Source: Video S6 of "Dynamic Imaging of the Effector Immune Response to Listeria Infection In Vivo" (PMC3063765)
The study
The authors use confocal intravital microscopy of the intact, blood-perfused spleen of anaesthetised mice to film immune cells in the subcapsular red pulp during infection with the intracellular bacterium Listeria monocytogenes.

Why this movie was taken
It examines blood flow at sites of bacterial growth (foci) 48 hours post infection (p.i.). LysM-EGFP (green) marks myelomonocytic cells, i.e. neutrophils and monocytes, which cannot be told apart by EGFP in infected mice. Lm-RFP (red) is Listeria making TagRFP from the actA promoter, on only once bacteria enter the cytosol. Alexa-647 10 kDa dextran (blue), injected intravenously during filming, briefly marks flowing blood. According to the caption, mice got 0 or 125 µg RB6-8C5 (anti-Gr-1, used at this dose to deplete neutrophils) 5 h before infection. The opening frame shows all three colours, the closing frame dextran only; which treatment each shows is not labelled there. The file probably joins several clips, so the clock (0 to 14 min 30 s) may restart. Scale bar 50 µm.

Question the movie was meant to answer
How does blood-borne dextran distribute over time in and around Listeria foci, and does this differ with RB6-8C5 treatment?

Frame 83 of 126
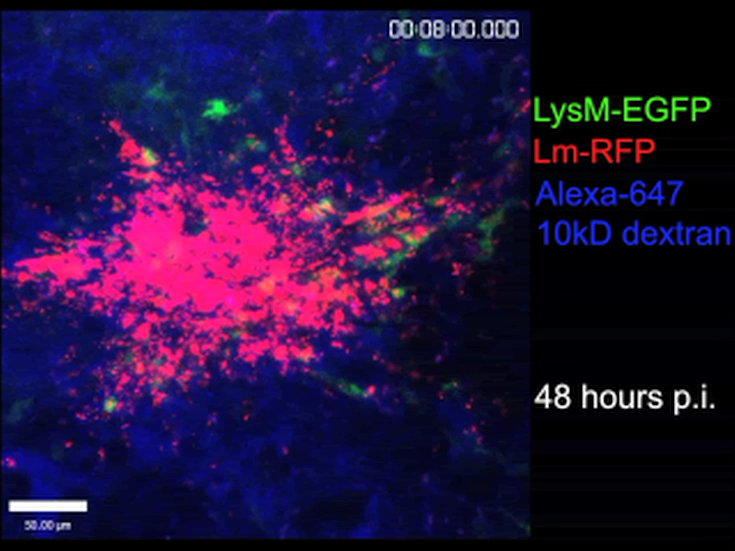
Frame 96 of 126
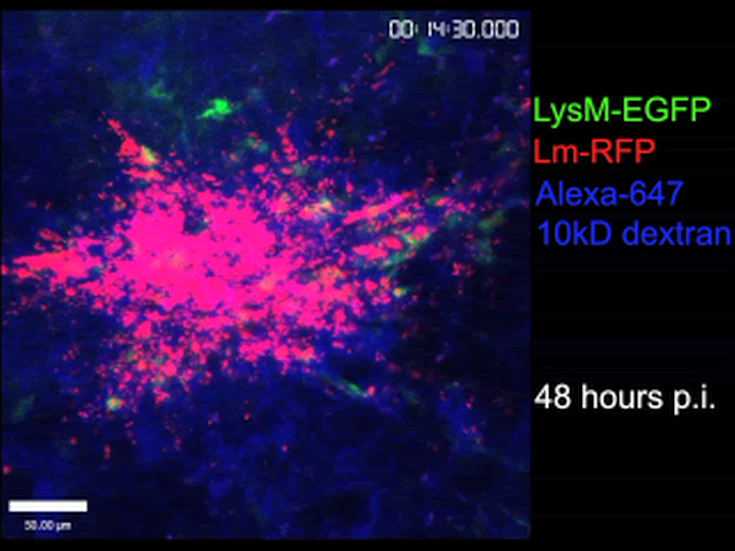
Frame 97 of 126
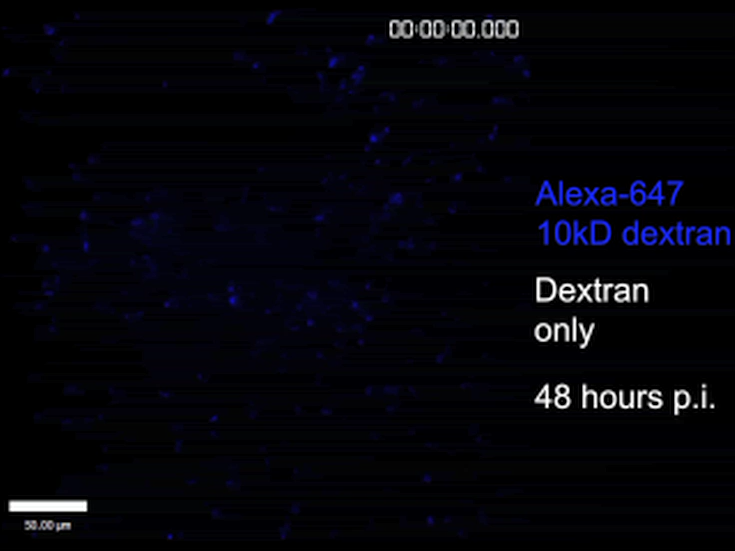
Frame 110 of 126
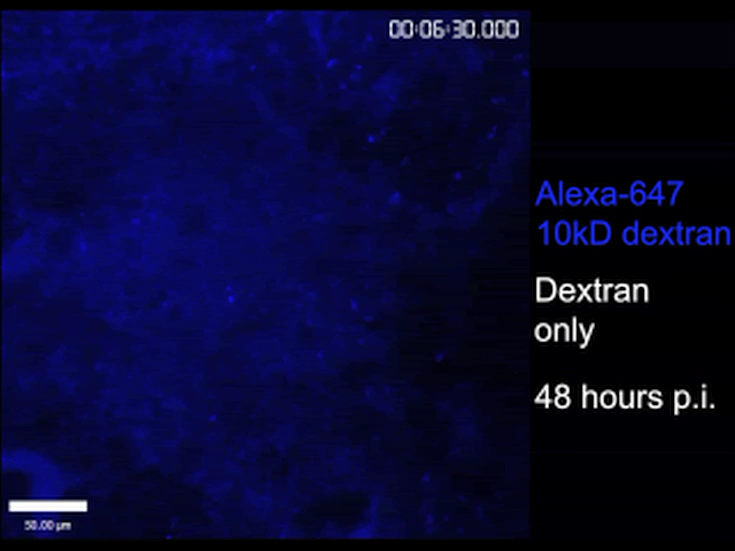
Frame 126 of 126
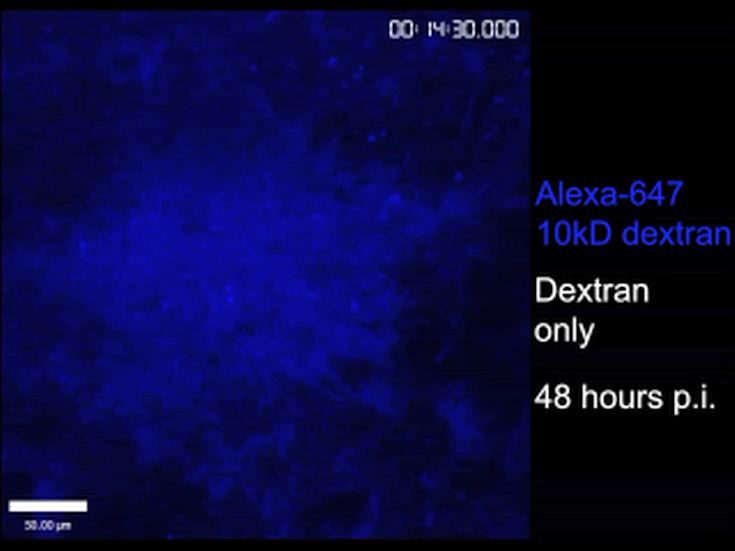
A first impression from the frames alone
The treated Listeria focus acts as a dextran sink and ends richer in tracer than its own pulp. The frames show plasma channels first. A diffuse signal then grows over the area matching the Lm-RFP mass, plateaus late and holds to 14:30 while the upper pulp dims. This is more than loss of the exclusion seen in the first mouse, because the focus goes from tracer-poor relative to pulp to tracer-rich. Established knowledge: a 10 kDa dextran leaks easily through damaged vessels, and it enters cells with broken membranes. Inference: leakage into a poorly drained space, or filling of dying infected cells, fits better than brisk perfusion.

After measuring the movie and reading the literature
Tracer enters the unguarded Listeria lesion late, and lingers
In the one neutrophil-depleted mouse filmed, a blood tracer reached the large Listeria lesion later than most of the nearby spleen, then rose there to nearly twice the level of the upper pulp and faded more slowly, so its final brightness cannot be read simply as faster blood flow.

First the limits: this is one treated focus in one mouse, and the tests that would settle mechanism (two tracer sizes, labelled red cells, a death dye, depth scans) cannot be run on this file.

In mice lacking neutrophils, Listeria forms a large red mass in the spleen. The paper injected a small fluorescent dextran and concluded that blood flow rises in such foci relative to surrounding pulp. The first reader called the focus a sink.

The time course is real. Channels light up at 2:00 with the focus still at baseline. All 32 of 32 patches inside the mass are dimmer than upper pulp at 3:00 and brighter at the end. Focus over upper pulp climbs from 0.54 at 3:00 through 1.03 at 6:00 to 1.73. Late on, the focus loses 0.6% per minute and upper pulp 3.4%. Bacterial signal is steady and the focus unsaturated, so drift, bleed-through and rescaling do not explain it. The one untreated focus stays at or below 0.54 of its pulp, or about 0.5 in a second box, although that pulp is saturated early.

Several results narrow the claim. Of 24 outside patches, 15 are brighter than the focus at 3:00 and none at the end, but nine never show the crossover, nine fill as late and eight hold as well; the late ones lie on the right. The treated pulp as a whole fades at 3-4% per minute, against 12% in the untreated mouse. Lateness is thus partly regional. What marks the infected area is its final height.

'Sink' is not supported. A compartment without washout, or simply delayed pulp, misfits by about 6 levels; one exchanging over about 2-3 min and holding about 1.6 times the pulp signal misfits by 0.7. That model has an extra parameter, depends on the input chosen, and also fits right-hand tissue and the rim. Dextran hardly follows bacteria at fine scale, which weakens but does not exclude filling of dying cells. Leakage, tissue breakdown and very slow flow in a wide pool cannot be told apart.

Fig 5A already shows the bright focus, and Fig 5D a mean near 104% of periphery in 3-5 mice. This field gives about 100% over its first 6 min against nearby pulp, but 141-146% against all distant tissue. Text S1 was unavailable. The liver study describes exclusion; the tumour study describes retention in another tissue. What remains new is a single poor-then-rich time course, and a caution that dextran brightness here need not mean blood flow.

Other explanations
(a) Increased blood flow in the focus (authors' wording), about 20%. For: signal above pulp at the end, a mean of 104% of periphery in 3-5 mice, and top-right tissue always dimmer. Against: 32 of 32 focus patches lag upper pulp at 3:00-4:00, and the ratio climbs throughout. Slow flow through an enlarged pool remains open.
(b) Irreversible trapping or filling of dying infected cells, about 12%. For: the focus holds within 1-2% of its peak and ends above all three visible channels (125 against 86-97), though these may be out of focus. Against: no-washout fits worse; no fine-scale match to bacteria. Only 46% of eroded-core pixels are clearly below RFP saturation and the video is compressed, so this is weak evidence.
(c) Optics alone (few red cells, shallower lesion), about 10%: could set the final height, not a changing ratio.
(d) Bleed-through, drift, rescaling, saturation in the focus: under 3%.
(e) Whole-field slow delivery and clearance: certainly contributes (treated pulp -3 to -4 %/min, untreated pulp -12), and explains why 8-9 of 24 outside patches are as late. It does not explain the lesion's height.

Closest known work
PMC3063765 (source, passages and Fig 5 opened): same field, bright focus shown and read as flow; the lag, the crossover and the slow fade are not described. PMC5958313 (passages opened): nearest separate study; liver Listeria foci exclude the same 10 kDa dextran at day 3 with myelomonocytic cells present; no depleted-focus time course in the passages read. PMC3539979 (passages opened): tumours, fixed sections, 2 MDa dextran; states that leaky vessels plus poor lymphatic drainage retain tracer, and reports poor accumulation relative to liver where perfusion was low; different tissue, size and method. Search only, not opened: PMC9784116 (retention in tumours), PMC7407081 (drug exposure in Yersinia spleen lesions), PMC9526706 (open human splenic circulation). Left as new: one time course showing poor-then-rich order in a neutrophil-depleted spleen focus.

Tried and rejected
Sink without washout (worse) and pure delayed, scaled pulp (worse). Bleed-through, drift, rescaling, focus saturation. Fine-scale match to bacteria: 0.08. Lateness as lesion-specific: rejected, 9 of 24 outside patches as late, 8 of 24 as well held. Crossover against every reference: fails for top-right tissue and 9 of 24 patches. Exchange model as lesion-specific: rejected, also fits right-hand tissue and rim; left and lower pulp show no clear lag behind upper pulp. Repeat in S4 and S8: no treated focus with dextran.

